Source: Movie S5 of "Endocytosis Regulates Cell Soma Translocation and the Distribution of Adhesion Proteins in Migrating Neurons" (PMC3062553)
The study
The authors culture explants of the anterior subventricular zone (SVZa; rodent, species not clearly stated for these explants) in a 3D gel of Matrigel and collagen I. Young neurons leave the explants and are filmed while endocytosis is disturbed with drugs or dominant negative proteins.

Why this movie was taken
It is one of two example neurons for the drug monodansyl cadaverine (MDC), an inhibitor of clathrin. Transmitted light (DIC), no fluorescent marker. The protocol is normal imaging medium, then medium with MDC for 30 min, then washout into normal medium; the file's frames are not known to be labelled with these changes, and the dose for this cell is not given. One image per minute; about 92 distinct frames, so roughly an hour and a half if none are missing. No clock or scale bar is seen. The image is the narrow strip at left; the grey bar and black area are blank in the frames checked. The paper calls the long extension the leading process and a swelling in it next to the cell body the dilation.

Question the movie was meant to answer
Do the movements of the cell body and leading process change during MDC treatment or after washout, and if so how?

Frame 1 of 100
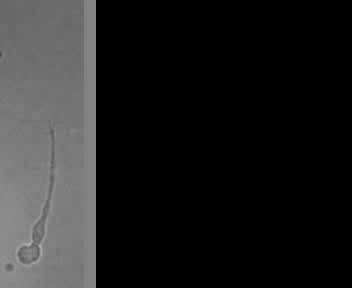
This is a single young neuron from the anterior subventricular zone, crawling through a Matrigel and collagen gel. It is polarised from end to end: a rounded cell body, mostly filled by the nucleus in such cells, then a spindle-shaped dilation, then a slender leading process many cell-body diameters long that ends in a fine, faint tip, probably a small growth cone.

In other work, these neurons move in steps. The leading process explores and grips the matrix, the dilation forms ahead of the nucleus and gathers the centrosome and Golgi, and the nucleus then jumps into it, pulled by microtubule motors in front and squeezed by actomyosin behind. Each jump also requires the rear to let go. Clathrin-mediated endocytosis could help by taking up adhesion receptors and surplus membrane there, and recycling could resupply the front. MDC tests that need, though it also inhibits transglutaminase, so it is not perfectly specific.

Here the cell body sits behind a narrow neck with the dilation already formed ahead of it, and no trailing process is visible. That arrangement fits a cell between jumps, poised for the next one, but one frame cannot show whether it is moving. By the protocol it should still be in normal medium.

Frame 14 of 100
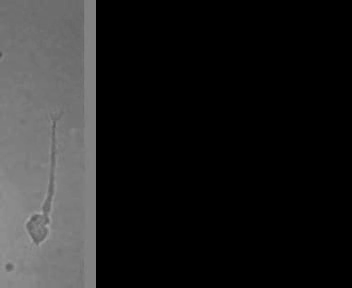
The neuron makes one nuclear jump, confirming that it was poised between steps. For about ten minutes the cell body stays behind the neck while the growth cone, now showing fine filopodia, advances by about one cell-body diameter. Then, within about two minutes, the bulk of the cell body passes through the neck into the dilation, which swells to hold it and leaves only a small knob behind. The growth cone holds its gain until this passage begins, then gives nearly all of it back as the cell body moves. By the current frame the rear has been drawn in to a short point and the tip has started to regrow.

The long wait and sudden passage suggest that force builds until the nucleus deforms enough to clear the neck. The collapsing rear fits actomyosin squeezing plus release of adhesions, though motor pulling from the front could contribute; neither is visible here. Tip withdrawal during the passage suggests that contraction or a loss of grip reaches the whole cell, not just the rear. The cell body has advanced much further than the tip, so the leading process is about a fifth shorter. A slight thickening at its base may be the next dilation. This is probably the pre-drug baseline.

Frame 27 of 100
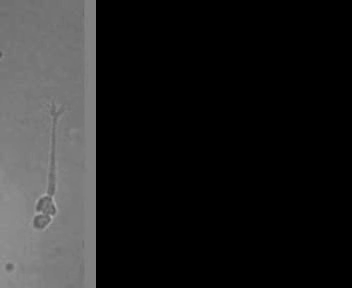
The neuron builds a second dilation and starts another jump, so the thickening noted earlier was indeed its beginning. For about four minutes the cell body hardly moves. The growth cone then collapses back by roughly a quarter of the leading process, leaving fine strands ahead of it that are probably retraction fibres still stuck to the matrix. Over the same few minutes the dilation swells beyond a new neck, so membrane and cytoplasm drawn back from the process may help fill it, though cytoplasm pushed forward from behind could do the same.

The tip then regrows to slightly beyond its earlier position and spreads a forked, filopodia-bearing growth cone. Meanwhile the pointed rear lets go and rounds up, and the cell body empties forward until the front lobe is the larger. This hourglass probably marks the nucleus squeezing through the neck. The transfer is slower than the first and unfinished, but one slower step is not evidence of MDC: extension, dilation and rear release all still work.

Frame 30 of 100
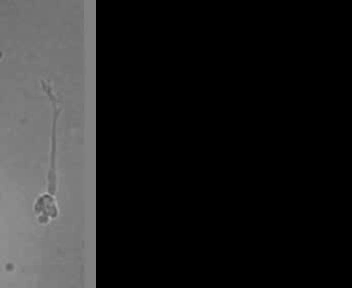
The neuron all but completes its second jump. For the first minute the rear lobe only shortens slightly. Over the next it loses the rounded, ring-like outline inside it while the front lobe broadens, probably because the last of the nucleus clears the neck. The rear then shrinks to a small knob. The neck and the front edge of the cell body hardly move, so contents are being passed forward into a dilation already in place. This fits squeezing from behind, but pulling from in front could look the same.

Meanwhile the growth cone chooses between its two branches: one grows well beyond the fork and the other withdraws to a short spur, adding about a fifth to the leading process. Extension here overlaps nuclear transfer, unlike the first jump, when the process shortened. The thickened base of the process is better defined, perhaps the next dilation. Nothing yet suggests impairment, though the drug status is unknown.

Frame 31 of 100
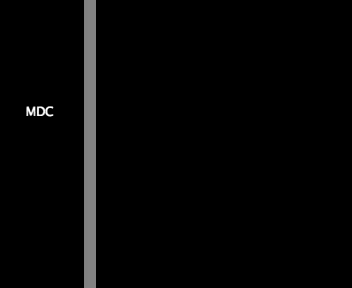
The neuron now passes from baseline into MDC: a title card replaces the cell for this frame, so no behaviour can be read here. The card settles what the last note left open. Both nuclear jumps, the growth cone's collapse and regrowth, and the branch choice took place in normal medium, and the slower second transfer is natural variation, not a drug effect.

The baseline is therefore about one jump every fifteen minutes, with the dilation, neck passage and rear release all working. The drug meets the cell just after a jump, with only a small rear knob left and perhaps the next dilation forming, so a pause of ten minutes or so would be normal.

If clathrin-mediated uptake is needed, adhesions would probably persist at the rear and the next jump would stall. If it matters more for membrane and receptor turnover in front, the growth cone or dilation should falter first. The time taken for the medium change is not shown.

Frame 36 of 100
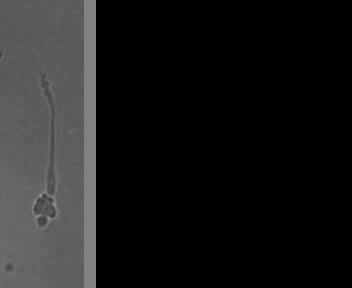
In its first view under MDC, after a medium change of unknown length, the neuron keeps its polarity, its leading process and much of the shape it had after the second jump. Its cell body is lobed and knobbly, but it already was in the last baseline frames, so the uneven outline cannot be put down to the drug. Squeezing through a neck may leave surplus membrane, which clathrin-mediated uptake would normally help remove, or may push out blebs where membrane comes loose from the cortex. The rear knob left by that jump is now a distinct round bulge still attached by a constriction.

The thickened base of the leading process reads as a dilation, so its formation has not been prevented; it was already beginning before the drug. The nucleus has not entered it, which is still within a normal pause. At the front, the fork has gone and a single thick, kinked tip lies slightly ahead of its last baseline position, so no net withdrawal has occurred. The next test is whether the rear is released and the process keeps growing.

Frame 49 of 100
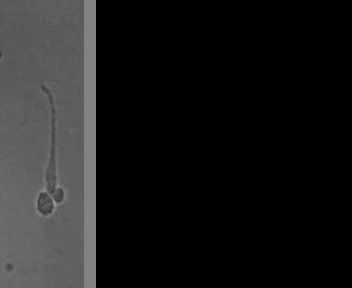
In MDC the neuron keeps changing shape, but its nucleus does not enter the waiting dilation. Over about thirteen minutes the main cell body barely advances, while one bulge beside the dilation grows and is absorbed, then another appears on the opposite side and enlarges as the cell body narrows. Contraction could be pushing cytoplasm out sideways rather than driving the nucleus through the neck; a lost grip between nucleus and forward motors would look similar. The first bulge takes about seven minutes to come and go and the second is still growing after four. In other cells blebs shrink back within one to two minutes (PMC4632591), so these are more like slow lobes of the cell body, perhaps with surplus membrane, than ordinary blebs.

The rear knob shrinks, leaves a small stub, then disappears, so rear retraction is not blocked, which weakens the idea of a rear adhesion that cannot let go. The dilation persists and broadens. The leading process loses about a fifth of its length, then regrows roughly half of that, so its tip remains dynamic. About fifteen filmed minutes have passed since the second jump, roughly one baseline interval, plus unseen time at the medium change, so a stall is possible but not yet shown.

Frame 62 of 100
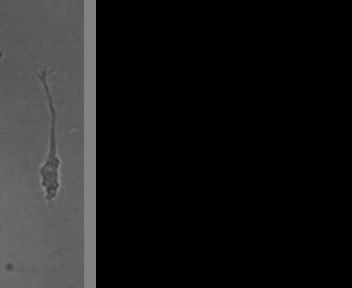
The neuron ends a long wait with a third jump, while still in MDC, since no further medium change has been announced. For about six minutes the cell body and its side bulge sit still behind the dilation while the tip draws back a little. Then the dilation broadens and roughens, the main lobe drains to a small remnant, and both lobes merge into one knobbly cell body where the dilation was. The main emptying takes about four minutes, probably carrying the nucleus with it, so the machinery that moves the nucleus was held back, not lost. The rear also draws in. The growth cone regrows and splays filopodia while the cell body moves, the opposite of the withdrawal in the first jump, so a jump does not require the tip to retract.

The wait was about twenty-seven filmed minutes, against about sixteen between the baseline jumps, which supports slowing in MDC, though one interval in each condition is little to compare.

The side bulge lasted about fifteen minutes in all and kept its size until the jump, so it was probably a stable lobe of cell body, perhaps with surplus membrane. The uneven outline resembles the one after the second baseline jump, so it may belong to jumping rather than to the drug.

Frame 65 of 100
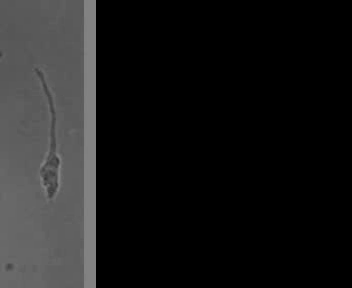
The neuron pauses after its third jump while its two ends keep remodelling. At the rear, a small protrusion pushes backward, rounds into a knob on a narrow stalk within about two minutes, and is drawn back into a tapered tail a minute later. Quick swelling and retraction fits a bleb driven by cortical contraction much better than the long-lived side bulge did, although a remnant of the emptied rear lobe being pulled in could look similar. Either way, the rear can still contract.

At the front, the splayed growth cone resolves into one direction: a single branch is kept, the filopodia on the other side withdraw, and the process ends in a slim, bent tip. The tip reaches little farther than the filopodia did, so this is mainly steering.

The front of the cell body hardly moves and no new dilation is clear. The cell is still in MDC, but three minutes is well within a normal pause, so this says nothing about whether the next jump will be delayed.

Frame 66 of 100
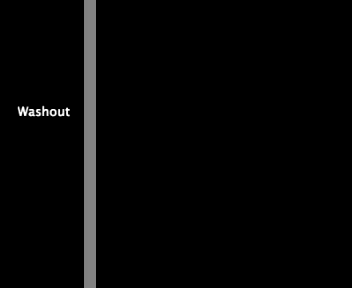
The neuron now passes from MDC into washout: a title card replaces the cell for this frame, so no behaviour can be read here. It closes a drug period of thirty filmed minutes, the same length as the baseline.

MDC did not abolish nuclear movement in this cell. It made one jump, against two in the baseline, after a wait of about twenty-seven filmed minutes against sixteen. The baseline count was helped by starting with the cell already poised to jump. The tip also lost ground relative to baseline: it advanced more than two cell-body diameters before the drug and less than half a diameter during it. Clathrin inhibition may be partial, or uptake may set how soon a jump can start rather than whether it can happen. With one cell and one delayed jump, chance also remains possible.

The cell enters washout with a knobbly body and a long leading process, but no clear dilation. Recovery should probably show as a new dilation, a return to roughly fifteen-minute jumps and renewed net growth of the process. Drug clearance and endocytic recovery could delay this.

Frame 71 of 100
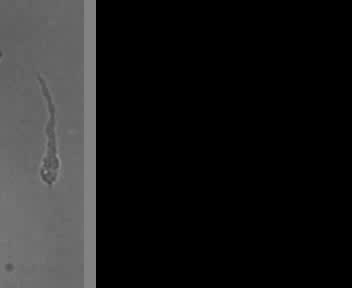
In its first view after washout, the neuron has changed shape across a medium change of unknown length. The rear has been drawn in by about three-quarters of a cell-body diameter while the front of the cell body stays put, so the cell has compacted rather than jumped. The base of the leading process, which had no clear dilation before, is now a broad column running forward from the cell body, with a gentle swelling partway along. It is longer and less compact than the baseline spindles and has no sharp neck. Cytoplasm and organelles may be moving forward to start a dilation, or a process that shortens may simply have thickened.

The nucleus probably remains in the cell body behind it, as no second lobe has filled. The cell body keeps a short tail, and its surface and interior are still uneven, with a bright, vacuole-like spot. The growth cone is blunt, without clear filopodia, and has withdrawn by about a third of a cell-body diameter.

Whether these changes began in MDC, during the medium change or in fresh medium is not shown, so they cannot yet be read as recovery.

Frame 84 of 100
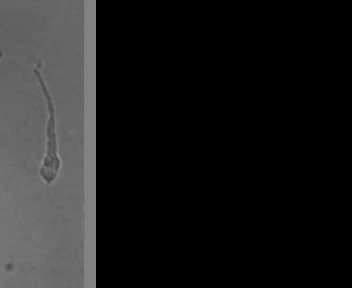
In washout the neuron does not jump: its cell body barely advances over about thirteen minutes while both ends stay active. At the rear, the cell body draws out into a taper with a trailing fibre, then rounds up and leaves only a faint thread. This fits cytoplasm withdrawing from a point still stuck to the matrix, so rear contraction persists without moving the nucleus. The growth cone regains a small, ragged end, and the process lengthens slowly, by about a sixth.

The base of the process stays a broad column with no neck or compact spindle, so a dilation has not been gathered. The cell body smooths, although an oblique boundary still divides it, perhaps the edge of the nucleus. The bright, vacuole-like spot fades within about six minutes, possibly a swollen endocytic compartment resolving, or moving out of focus.

The wait since the third jump is now about eighteen filmed minutes plus unseen time at the medium change, only a little over the baseline interval. Shape is recovering before jumping, perhaps because drug clearance or endocytic recovery is slow, but this is not yet a clear stall.

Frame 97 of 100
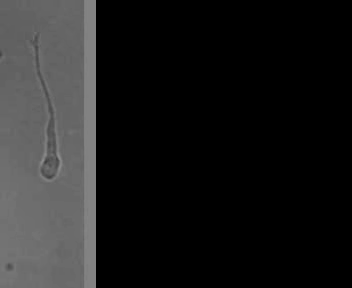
The neuron's front recovers while its nucleus still does not jump. Within about seven minutes the growth cone advances steadily by more than one cell-body diameter, lengthening the leading process by about a quarter, then holds its ground as a forked tip with filopodia. The cell body hardly moves, so this length is real growth, needing assembly of cytoskeleton and probably delivery of membrane. Restored recycling could supply that membrane, but the tip also regrew in MDC, so extension alone does not prove recovery of endocytosis.

The trailing thread disappears and the pointed rear rounds up and advances slightly, so a stuck rear is unlikely to be holding the cell. The oblique boundary inside the cell body also fades, leaving a smooth oval.

The base of the process remains a broad column without a compact dilation. In olfactory interneurons in Matrigel, a lengthening process raises membrane tension, which triggers calcium entry and contraction at the rear (PMC11790904). Here the process is now longer than just before the third jump, yet no jump follows, so length alone is not enough. With over thirty filmed minutes since that jump, about twice the baseline interval, the missing step is probably gathering the dilation or coupling the nucleus to it. Lasting drug effects, slow recovery or cell fatigue could all explain this.

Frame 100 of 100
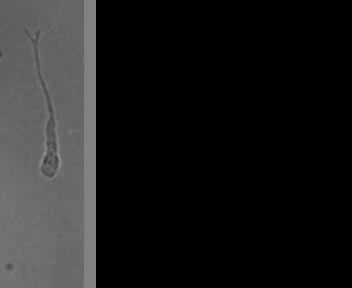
The neuron ends the movie still exploring at the front without a fourth nuclear jump. At the growth cone, one branch lengthens for about two minutes and then partly withdraws as the opposite branch grows out, leaving an even Y. Unlike the earlier choices, no winner emerges, so actin-driven protrusion and retraction are active but direction is still open.

The cell body narrows slightly, mainly at its front, and its rear edges forward a little. This could be early squeezing toward the broad base of the process, but there is no compact dilation and the nucleus has not visibly transferred.

Overall, this cell made two jumps in normal medium, one in MDC and none in washout, each filmed for thirty minutes. In MDC both ends slowed: the nucleus jumped late and the tip made little net ground. In washout they separated, with process growth returning to its baseline rate while nuclear movement did not. Lasting endocytic inhibition fits the missing jump, but one cell cannot exclude fatigue, phototoxicity or chance.

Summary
A migrating SVZa neuron alternates two actions: its leading process explores, and its nucleus jumps into a dilation formed ahead of it. Motor pulling in front and actomyosin squeezing behind probably drive the jump, but neither is visible here. Each condition is filmed for thirty minutes; two title cards (31–35 and 66–70) hide medium changes of unknown length.

In normal medium (frames 1–30) the neuron jumped twice, by frame 14 and again by frame 30. Cell body and tip each advanced about two cell-body diameters. In MDC (36–65) the cell body stalled beside a waiting dilation with a lobed outline, then jumped once, by frame 62, advancing about 1.4 diameters. The tip withdrew and regrew but gained less than half a diameter. In washout (71–100) the cell body smoothed and crept about a quarter of a diameter without jumping. The leading process, shortened during MDC, regrew to at least its original length, fastest between frames 84 and 91, and ended in an even fork.

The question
The movie answers partly. Both movements change in MDC. Nuclear jumps drop from two to one after a wait of about 27 filmed minutes against 16 (frames 30–62), and net tip advance falls to less than a fifth of baseline (36 and 65), although the tip still extends and retracts. In washout the two separate: tip advance returns to the baseline rate (71 and 100), but no jump follows in thirty minutes. The paper's other MDC neuron (Movie S4) also stayed put in MDC, but jumped about fifteen minutes into washout, so the missing recovery here may be particular to this cell. Dilation broadening, nuclear passage and rear retraction all occurred at least once under MDC, so none was abolished. One neuron, very few jumps, a baseline that began with the cell poised and no untreated control of similar length cannot establish cause, and nothing here reports endocytosis directly. Related work links loss of dynamin to integrin β1 building up at the cell rear (PMC7490296); rear retraction in MDC does not suggest a fixed rear anchor in this cell.

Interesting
1. Surface lobes may belong partly to jumping. The cell body is knobbly just after jumps both before the drug (frame 30) and in MDC (62), and the neuron in Movie S3 is also knobbly before its drug, so MDC may prolong surplus membrane rather than create it. Confidence: moderate for the pattern, low for the cause. Test: image a membrane dye, cortical actin and clathrin through jumps with and without MDC.

2. Tip behaviour around jumps is variable. The growth cone withdrew during the first jump (frames 11–13) and before the second, as the dilation swelled (19–22), but advanced during the third (58–62). Material from the process might feed the dilation in some jumps, but withdrawal is not required. Confidence: high for the pattern in this cell, low for the feeding idea. Test: track photoactivated membrane and cytoplasm from the process.

3. In washout the leading process grew longer than before the third jump while its base stayed a broad column without a compact dilation (71–100). In olfactory interneurons, process extension raises membrane tension and triggers rear contraction (PMC11790904); here extension did not lead to a jump, perhaps because that signal failed, or because the centrosome or Golgi was not gathered ahead of the nucleus. Confidence: high for the separation, low for the mechanism. Test: label calcium, centrosome, Golgi, nucleus and myosin during longer washout, with untreated controls and clathrin-specific perturbation.

